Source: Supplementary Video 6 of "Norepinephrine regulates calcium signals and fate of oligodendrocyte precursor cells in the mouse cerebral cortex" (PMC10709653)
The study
The authors use transgenic mice carrying a calcium sensor and a red reporter in OPCs to record calcium signals and follow cell fate, in awake mice, acute brain slices and culture.

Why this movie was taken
It is part of the slice pharmacology. One cortical OPC in an acute slice from an adult NG2-mGC6s;tdT mouse is filmed by two-photon microscopy. Left: pseudocoloured mGCaMP6s, a membrane-anchored calcium sensor (brighter when calcium rises). Right: a still, averaged tdTomato image of the cell (grey) with calcium microdomains (CaMs) detected as active by software overlaid in green; their number is printed as #CaMs. The bath contains TTX (0.5 µM, blocks neuronal firing) from 0 to 277 s, then TTX plus phenylephrine (PE, 10 µM, an alpha1 adrenergic receptor agonist) from 278 to 550 s. Acquired at 3.1 frames/s, displayed at 75 frames/s; clock in seconds. Scale bar 10 µm.

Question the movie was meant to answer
What calcium activity does the OPC show, and where in the cell, in TTX alone and with PE added?

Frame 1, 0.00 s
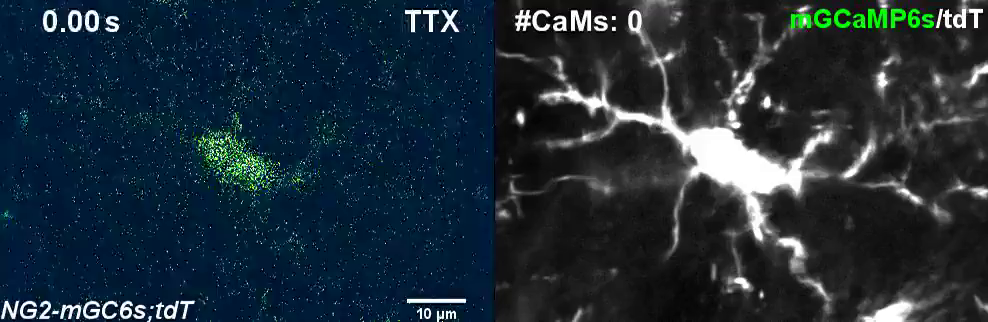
The OPC is at rest at the start of recording, with calcium near baseline and no microdomain detected (#CaMs: 0). TTX has silenced action potentials, so any calcium rise in this period should come from the cell itself or from signals that do not need neuronal spikes, such as spontaneous transmitter release.

The tdTomato image shows an OPC's typical form, an elongated soma with thin, branching processes. In other work, these processes sample the surrounding tissue, receive synapses from neurons and carry brief, local calcium transients, which can arise from entry through membrane channels or release from the endoplasmic reticulum. Because mGCaMP6s is tethered to the membrane, it can report such events in very thin branches.

The experiment will ask whether alpha1 adrenergic receptors drive this signalling. These receptors normally respond to noradrenaline and couple mainly through Gq to phospholipase C and IP3, releasing stored calcium. If the OPC responds to PE with firing blocked, the drug is acting on the OPC itself or on neighbours such as astrocytes.

For now, mGCaMP6s is visible mainly in the soma and barely in the nearest process stubs. That glow probably reflects more sensor-bearing membrane there, not a somatic calcium event; one frame cannot exclude higher resting calcium.

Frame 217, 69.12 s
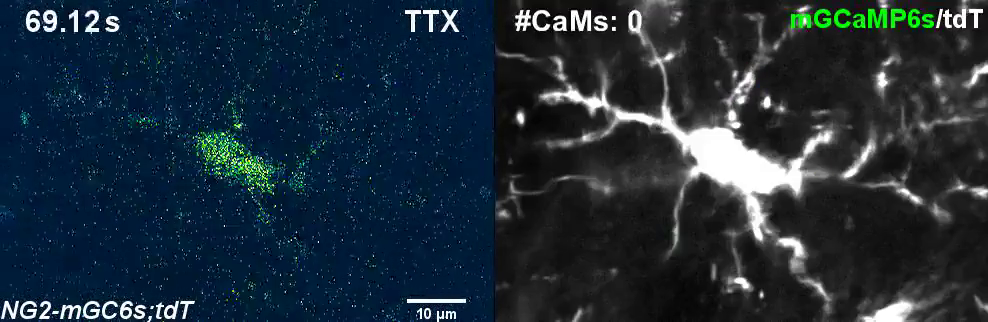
With neuronal firing blocked, the OPC still produces sparse, local calcium signals in its processes. A tiny domain flickers for about a second at 13 s beside the soma. From 21 s two adjoining microdomains are active along the beaded process rising from the soma; the outer one drops out by 35 s and the one nearer the soma by 37 s. From 53 to 68 s a different microdomain is active, far out on a thin process on the opposite side of the cell, and at 69 s the count is 0. These rises are faint in any single frame, but the averaged mGCaMP6s signal rises at just these sites and nowhere else in the arbor.

Separate branches thus signal at different times, with no sign of a wave through the cell. Rises of about 15 s outlast a single transmitter release, so calcium probably enters through channels or leaves nearby stores slowly, then is buffered and pumped away before spreading. In cultured oligodendrocyte-lineage cells without neurons, similar local transients depend on store-operated entry and store release (PMC7438061); repeated spontaneous transmitter release could also contribute here. The soma's glow stays steady throughout, which supports the earlier reading that it reflects dense sensor-bearing membrane, not a somatic transient.

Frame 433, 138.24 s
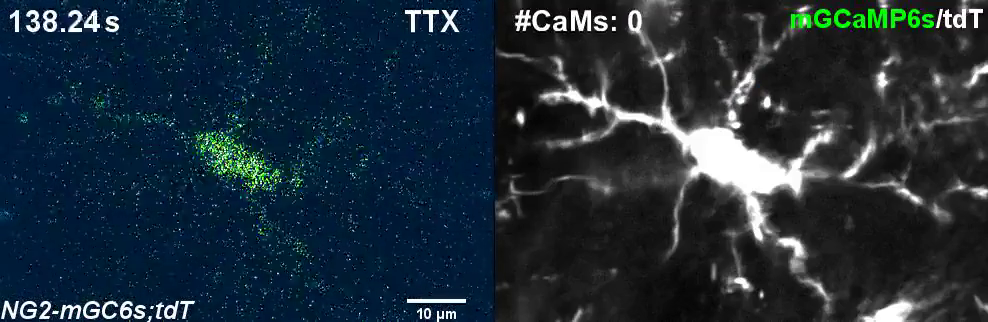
The OPC produces two or three more local calcium events in TTX and then falls silent. The thin process that was active before 69 s is scored again from 70 to 77 s, so that site either stayed near threshold or fired twice. From 76 to 89 s a microdomain is active near the far end of the thin branch that climbs from the main process, about 20 µm from the soma, and from 83 to 89 s another joins it near the tip of the side branch off the main process. The averaged mGCaMP6s signal rises at both of these sites, more strongly on the climbing branch. The count is then 0 from about 90 s through 138 s.

The sites sit on different branches and overlap only partly in time, which again fits branches that signal independently. A thin branch has little volume for its membrane, so a small calcium influx or store release could raise calcium there and be cleared before reaching the soma. The frames cannot tell these sources apart.

Somatic mGCaMP6s stays steady, and the faint flicker in nearby processes is no larger than the noise. This low, scattered activity is the baseline against which PE will be judged.

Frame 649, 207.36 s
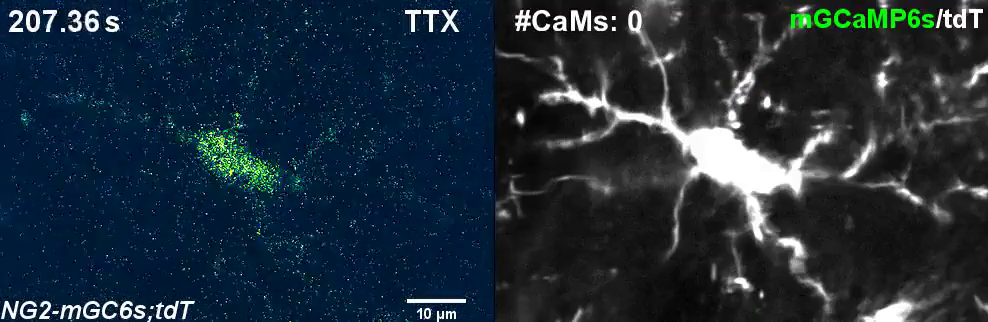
The OPC stays at its calcium baseline in TTX. The quiet that began by 90 s continues from 138 to 207 s, broken only by one speck scored for about a second at 156 s beyond the descending arbor. Raw mGCaMP6s shows no rise there, so this is probably a false detection. The main process and the stub above the soma look slightly brighter at some moments, including a small spot on the main process at 196 s, but none of these is scored active and they resemble the noise.

Somatic mGCaMP6s remains about as bright as before, so the quiet is unlikely to come from sensor bleaching or the cell drifting out of focus. It also shows no sign of the sustained calcium rise expected in a damaged cell. With spikes blocked, whatever triggers local events in this OPC probably does so only rarely. The early events are too few to tell whether activity has truly declined or is just irregular.

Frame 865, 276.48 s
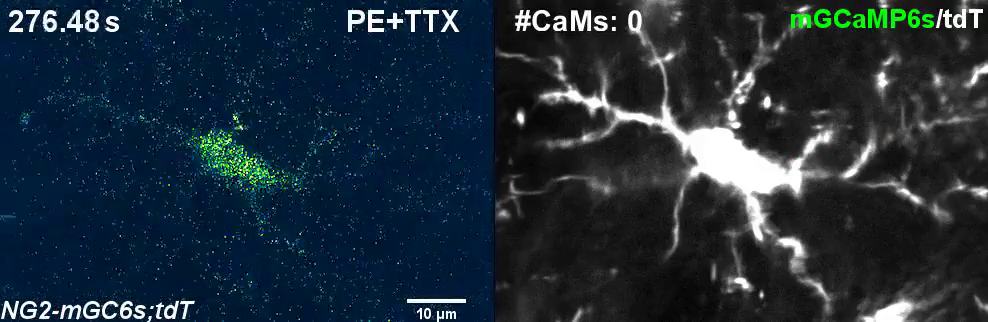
The OPC resumes local calcium signalling while still in TTX alone, and more of its branches take part than in any earlier spell, so its quiet was irregular firing, not a lasting decline. A microdomain near the tip of a side branch off the main process, about 20 µm from the soma, is active continuously from 232 to 267 s. During it, a curved branch at the pole facing away from the main process is active at 246-253 s, a thin extension beyond it at 259-264 s, and the climbing branch at 262-266 s, closer to its base than the earlier event, giving up to three domains at once. Raw mGCaMP6s also rises briefly, unscored, in the tip of the faint process beneath the main one (237-247 s) and along the extension until about 273 s. Somatic mGCaMP6s stays steady.

The side-branch signal lasted about 35 s, which would outlast a single transmitter release and fits slow store release or prolonged channel influx better. The overlap of distant branches could be chance or a shared stimulus in the tissue; nothing here separates these.

All scored sites are inactive by 268 s, before PE is marked at about 276 s. The activity therefore preceded the drug, and silence now says nothing about alpha1 signalling: PE probably has yet to reach its receptors.

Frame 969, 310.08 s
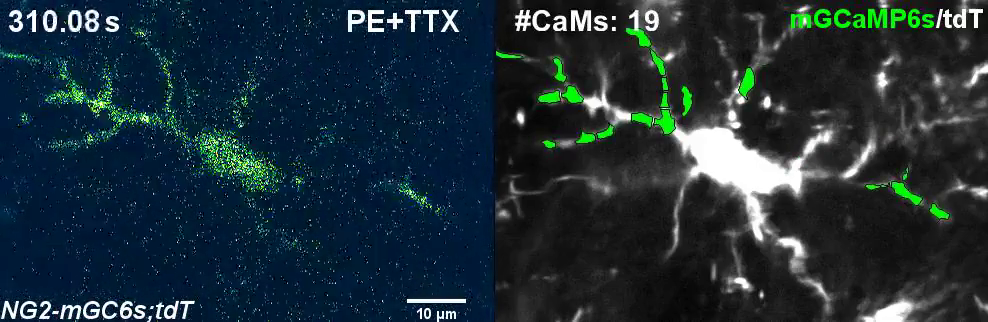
The OPC switches from rare, isolated events to strong calcium signalling across much of its arbor, about 15 s after PE is marked. It is still silent at 288 s, then reaches 5 active microdomains at 293 s, 10 at 299 s and 19 at 310 s, against at most three at once in TTX. The lag fits drug wash-in followed by alpha1 receptor-Gq-IP3 signalling, though PE acting through astrocytes remains possible.

Calcium rises first at the outer branch points of the main process, then strengthens toward the soma and fills the side and climbing branches, covering roughly 15 µm in about 15 s. That slow spread probably reflects store release recruiting neighbouring stores. The beaded process joins from about 296 s and a process on the far side of the cell by 310 s, while somatic mGCaMP6s stays steady, suggesting separate initiation rather than a wave through the soma. The outer part of a thin process below the soma also flashes for a few seconds at about 300 s. The outer branches of the main process remain active for at least 17 s, so release or influx is probably outlasting clearance.

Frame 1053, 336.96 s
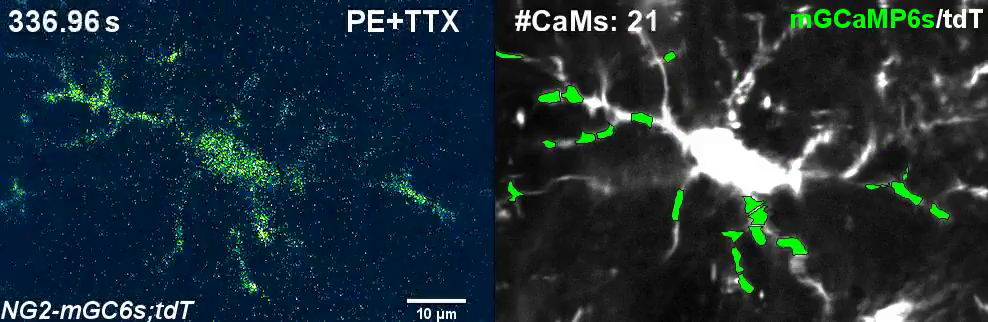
The OPC keeps its alpha1-evoked calcium response going by passing activity between branches. The count dips from 20 to 14 at 324 s, then recovers to 21-22 as new sites replace those that stop. The climbing branch falls silent by 324 s and the beaded process dims soon after. On the opposite side of the soma, a thin descending process switches on by 324 s, the tip region of another by 327 s, and the thick stem beside the soma only by 332 s, with neighbouring branches following by 337 s.

The tip region preceding the stem argues against calcium simply flowing out of the soma, whose mGCaMP6s stays steady; its larger volume may dilute incoming calcium. Branches probably differ in receptor density, stores or drug arrival.

The outer main-process branches and the far-side process are active at every time point seen here. Continued IP3 production, perhaps with store-operated influx, could sustain them, while stores emptying or IP3 receptors inactivating could end the briefer responses. Astrocyte relay remains possible.

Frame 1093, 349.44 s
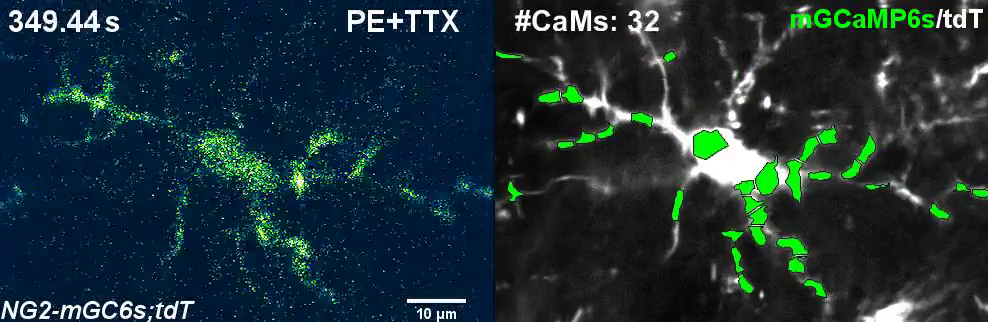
The OPC's alpha1-evoked response reaches a new part of the arbor and arrives at the edge of the soma, with active microdomains rising from 21 to 32. The descending process beneath the soma, previously active mainly near its base, carries high calcium along its outer length by 343 s. The processes at the soma pole facing away from the main process follow: their outer curved branch and connecting segment are up by 347.5 s, and the branch stub at the pole rises steeply at about 348.5 s to become the brightest site at 349 s, together with the inner curved branch that springs from it. This outer-to-inner order suggests calcium release recruited toward the soma, probably where branches converge.

Two somatic domains are scored, one at the end facing the main process by 347.5 s and one beside the bright stub by 349 s, but raw somatic mGCaMP6s is still almost at its resting level. The first of these shows no rise above the noise yet, so it is not good evidence that the soma started at the end away from the stub.

The far-side process fades near its middle while more distal sites stay active, so branches still recover on their own schedules.

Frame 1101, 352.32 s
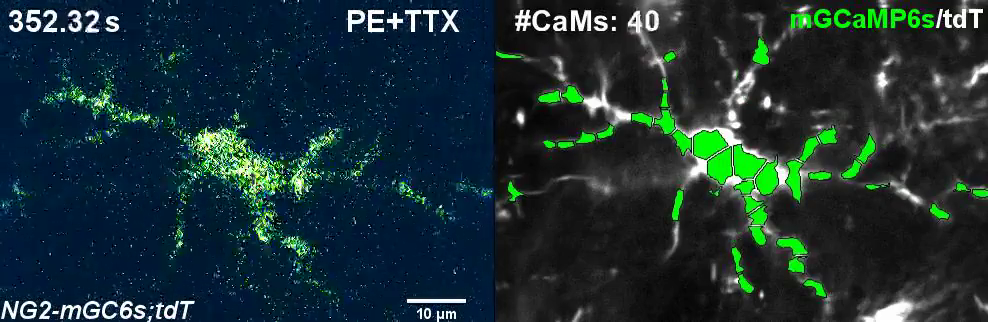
The OPC's soma now joins the alpha1-evoked response fully, as a calcium front that began in its branches crosses it. Raw somatic mGCaMP6s, nearly at rest at 349 s, climbs steeply within about 2 s. The part next to the bright stub and the root of the descending process lead, at about 350.5 s, and the middle and the end facing the main process follow within roughly a second. All four somatic domains are active from 350 s.

By 352 s the rise is reaching the main-process base, on the side of the soma opposite the stub. Calcium is therefore probably sweeping through the cell from the stub and descending process toward the main process. A front that advances several micrometres per second and stays strong fits regenerative store release better than passive diffusion from the stub. Earlier activity in the branches may have primed somatic stores as IP3 accumulated; influx could contribute. The difference between the soma's own ends is close to the frame interval, so the direction is clearer from stub to main-process base than within the soma.

The outer descending process dims even as the soma brightens, so it is probably clearing calcium on its own schedule. The count reaches 40.

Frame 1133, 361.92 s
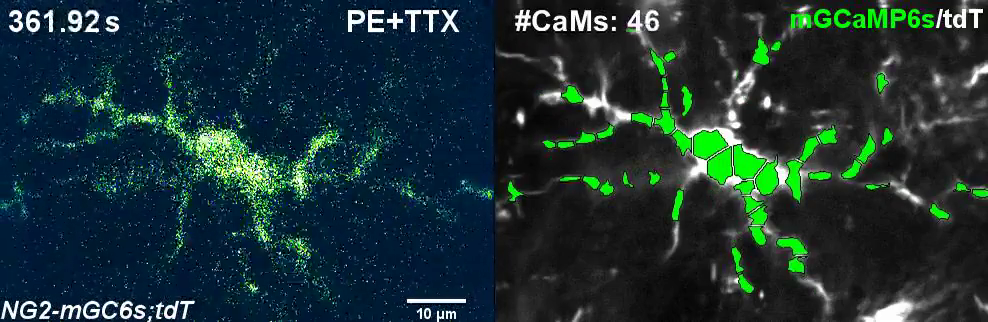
The OPC holds calcium high in its soma while recruitment continues in the branches, taking the count from 40 to 46. Somatic mGCaMP6s stays near its new level for about 10 s, too long for slow sensor decay alone, so release or influx is probably still offsetting clearance.

The raw signal now supports outward spread along the main process. The dim stretch beside the soma fills in by 355 s, and the climbing branch, barely visible at 352 s, brightens; its upper part is scored active by 361 s. Local IP3-driven release there remains possible.

Spread from the soma does not explain everything. A faint process running beneath the main process becomes active at a mid-length site by 355 s, then at a site nearer the soma by 357 s and at others on both sides by 361 s, suggesting separate initiation. The outermost descending domain drops out by 359 s and the main-process tip loses one of its two domains, so some distal sites recover despite sustained somatic calcium.

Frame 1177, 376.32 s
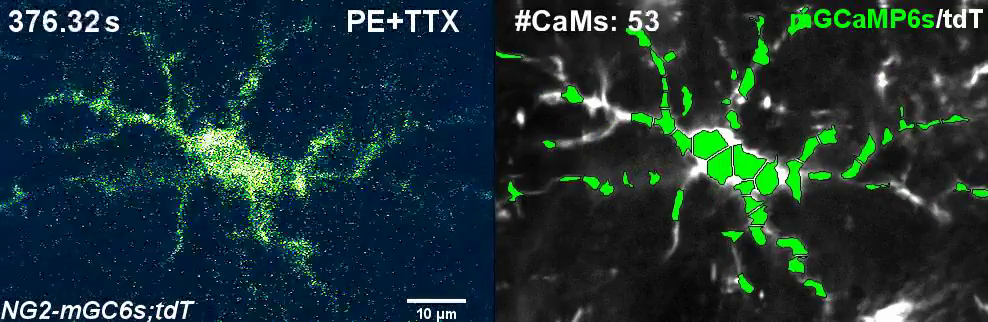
The OPC pushes its alpha1-evoked calcium response toward the edges of its arbor, and the count climbs from 46 to 54 before settling at 53. The beaded process, which had dimmed after its early response, fires again. Its upper part is active first, a site near its base joins by 367 s, and its outer end follows by 372-376 s. This second response fits stores that have refilled under continuing IP3 production. It also begins away from the soma, so somatic calcium probably did not simply flow into it.

Other tips join too: the climbing branch by 365 s and, by 374-376 s, a thin extension beyond the outer curved branch at the opposite pole. The outermost descending site, which had recovered, is active again by 365 s.

The far-side process meanwhile clears: its lower branch falls silent by 372 s and raw mGCaMP6s there drops to about a fifth of its peak. The side branch off the main process loses scored domains from 367 s, but its raw signal is still above half its peak at 376 s, so calcium there has not really recovered. Somatic mGCaMP6s has now stayed high for about 25 s, so local clearance in some branches still works while release or influx sustains the soma.

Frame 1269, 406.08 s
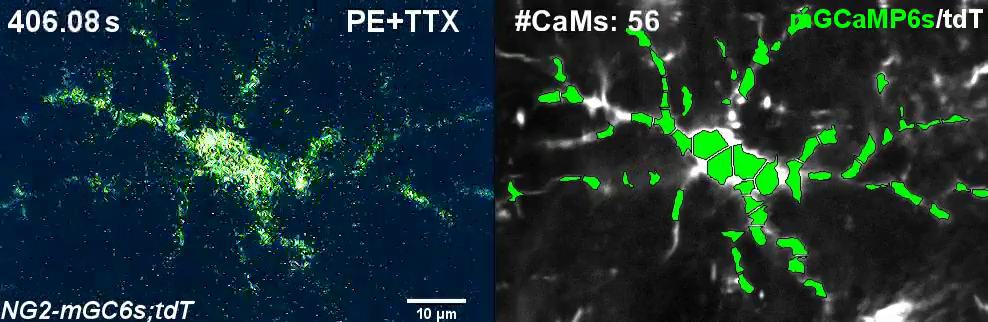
The OPC's alpha1-evoked response approaches a plateau: the count peaks at 59 at 391 s and eases to 56, as sites that recover are roughly replaced by others. The clearest change is in the outer far-side process, silent since 372 s, which fires again. Part of it is active by 386 s and its outermost part by 391 s, while raw mGCaMP6s there strengthens through 395 s. Like the beaded process, this branch cleared its calcium and responded again under continuing PE, so neither its stores nor its receptor pathway was lastingly exhausted. Its outward order fits release recruited along the branch.

The side branch off the main process now clears along its whole length, its raw mGCaMP6s falling from about 70% of peak at 386 s to under 20% at 406 s, even though a site near its base is scored active from 390 s. A twig near the main-process tip joins by 401 s.

Somatic mGCaMP6s has stayed high for about 55 s. In cultured human OPCs, other Gq-coupled agonists evoke oscillating store release together with store-operated entry (PMC9007940). The same pair could support this soma's plateau and its branches' repeats, but this movie cannot separate them.

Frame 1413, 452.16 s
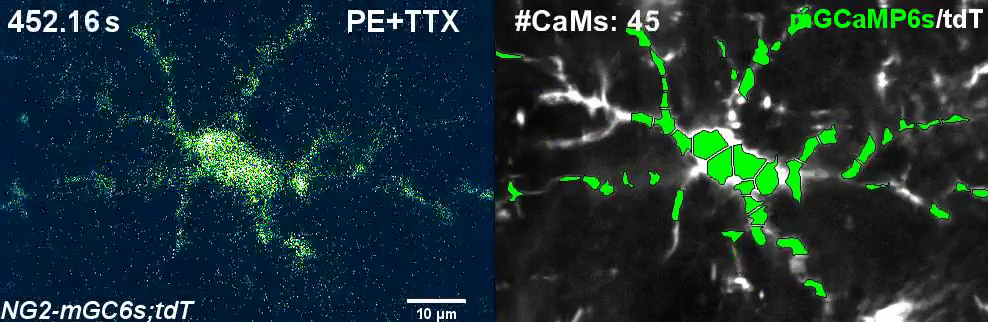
The OPC's alpha1-evoked response starts to retreat from some of its outer branches, and the soma begins to ease from its peak. The count stays at 52-55 from 414 to 444 s, then falls to 45 by 452 s. The main loss is in the outer main process, one of the first regions to respond to PE: its domains are silent by 452 s, and raw mGCaMP6s there drops below a tenth of its peak. Somatic mGCaMP6s stays at its peak until about 420 s and then settles at roughly 80% of that rise through 452 s.

The retreat is uneven. The side branch flickers at different sites before going quiet. A twig of the descending arbor stays bright until about 429 s and has largely cleared by 444 s, along with the outermost descending site. The far-side process fades by 438 s but fires again at 440-450 s in raw mGCaMP6s, a burst only partly scored, and its tip follows by 452 s. The extension at the opposite pole persists.

PE remains in the bath and the soma is still high after about 100 s, so cell-wide loss of drug or receptor signalling is unlikely. Thin branches probably clear calcium efficiently once local stores run down or IP3 receptors inactivate, whereas the soma still has enough release or influx.

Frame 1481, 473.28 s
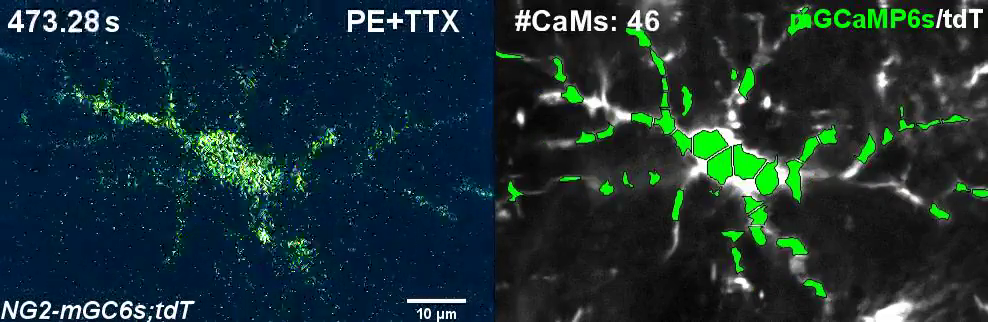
The OPC's main process fires again, so its outer branches had not lost the ability to respond when they fell silent by 452 s. A twig near its tip is active again by 455 s and a neighbouring site by 470 s, when part of the side branch also joins. Raw mGCaMP6s brightens in the outer process at 470 s, then strongly along the stretch toward the climbing branch by 472 s, and enters that branch by 473 s. This inward order, with no rise in the soma, favours release starting in the branch over calcium flowing out of the soma. Stores there have probably refilled, or IP3 receptors recovered, under continuing PE.

The count had dipped to 39 at 466 s as the lower climbing branch switched off; that branch's return by 473 s helps restore it to 46. The beaded process meanwhile loses its middle sites. The earlier retreat thus now looks like a pause in repeated local responses.

The soma behaves differently. Its mGCaMP6s sinks from about 80% of its peak rise to roughly half over this interval, although all its domains are still scored active. Clearance there now exceeds release plus influx, while branches still fire in bursts.

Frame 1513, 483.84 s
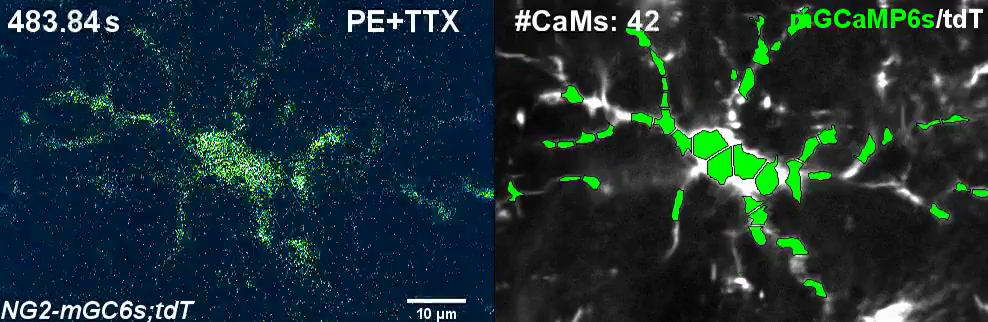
The OPC keeps firing locally while others of its sites recover, so the count ends lower, at 42, after fluctuating between 43 and 47. The side branch off the main process, active only near its base at 473 s, now fires outward, reaching its more distal sites by 479-480 s. The beaded process regains its middle sites at 480-482 s and an outer site by 484 s, though weakly in raw mGCaMP6s. In the side branch, release is probably recruited outward as local stores or IP3 receptors recover.

Near the soma pole facing away from the main process, a new burst runs inward: the inner curved branch leads, and the stub it springs from strengthens about 5 s later, by 477-479 s, without a matching somatic rise. These sites were already scored active, so the unchanged domain hides the burst. The outermost far-side tip also rises to its highest level so far.

The faint process beneath the main one loses its sites nearest the soma, and a twig of the descending arbor stops by 482 s. Somatic mGCaMP6s has sunk to about 40% of its peak rise, although it is still scored active. Even a burst reaching the stub no longer ignites the soma, so somatic stores or IP3 receptors are probably less excitable than at 350 s.

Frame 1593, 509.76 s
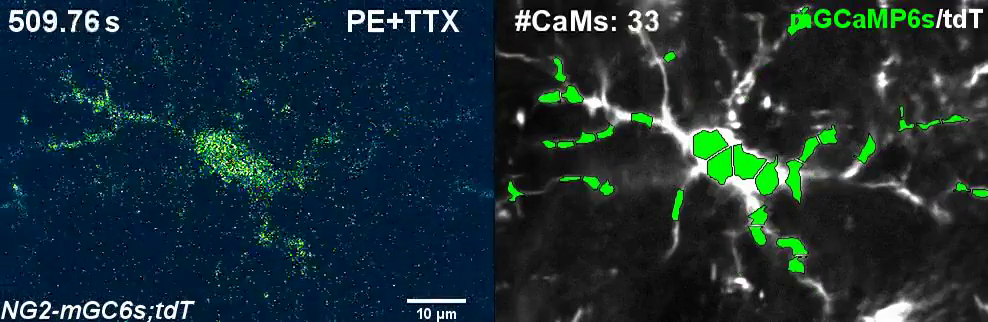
The OPC retreats from several branches and its soma is close to rest, but local firing continues. The count slips from 44 at 488 s to 33 by 505 s, and raw mGCaMP6s falls faster than that: averaged over the processes it more than halves between 484 and 505 s, so many domains stay scored after their calcium has mostly cleared. The climbing branch loses most of its domains by 488 s, and the main-process base beside the soma is silent by 501 s. Somatic mGCaMP6s sinks from about 40% of its peak rise to about 15%, with all four domains still scored. The beaded process keeps only outer activity by 505 s.

At the opposite pole, the burst in the stub and inner curved branch fades by 492 s as raw mGCaMP6s rises in the outer curved branch farther from the soma, peaking around 496 s and fading by 501-510 s, while the thin extension beyond it is also bright. A different branch of the same pole has fired, so neighbouring branches still take turns.

By 510 s the side branch brightens strongly and the outer main process begins to, and their domains return. With PE still present and the soma nearly recovered, local store refilling or IP3-receptor recovery probably sets these repeats.

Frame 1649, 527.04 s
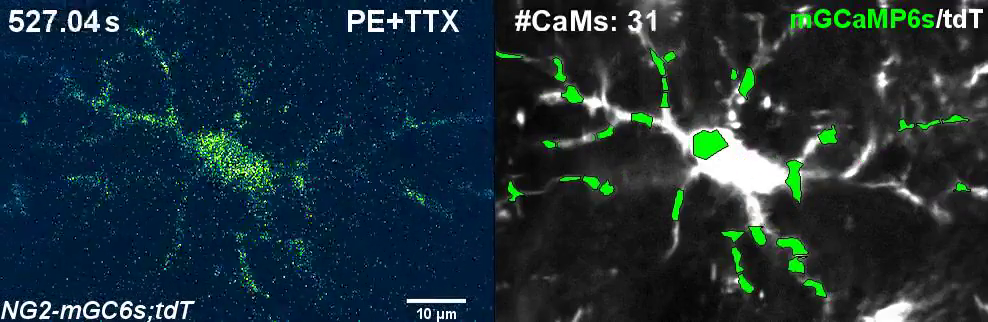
The OPC's soma has almost returned to rest, although PE is still in the bath. Four somatic domains are active until 513 s and one by 524 s, with the middle silencing first and the end facing the main process holding on. Raw somatic mGCaMP6s, which had been sinking for more than a minute, is only about a tenth of its peak rise above the TTX level. The loss of domains therefore comes late in a gradual recovery. Clearance exceeds release plus influx, perhaps through partial store depletion or receptor desensitisation.

Thin branches fire meanwhile. The side-branch burst peaks soon after 510 s and is nearly over by 527 s. The climbing branch restarts at 518 s, in its middle and lower parts at almost the same moment, and brightens through 525 s. A twig of the descending arbor becomes active mid-length by 521 s, then at both ends by 524 s, and is strongly bright by 527 s, although the descending process nearer the soma fell silent by 513 s. Bursts in branches beside a nearly resting soma strengthen the case for local release. The count dips to 27, then returns to 31, so signalling is now almost confined to branches.

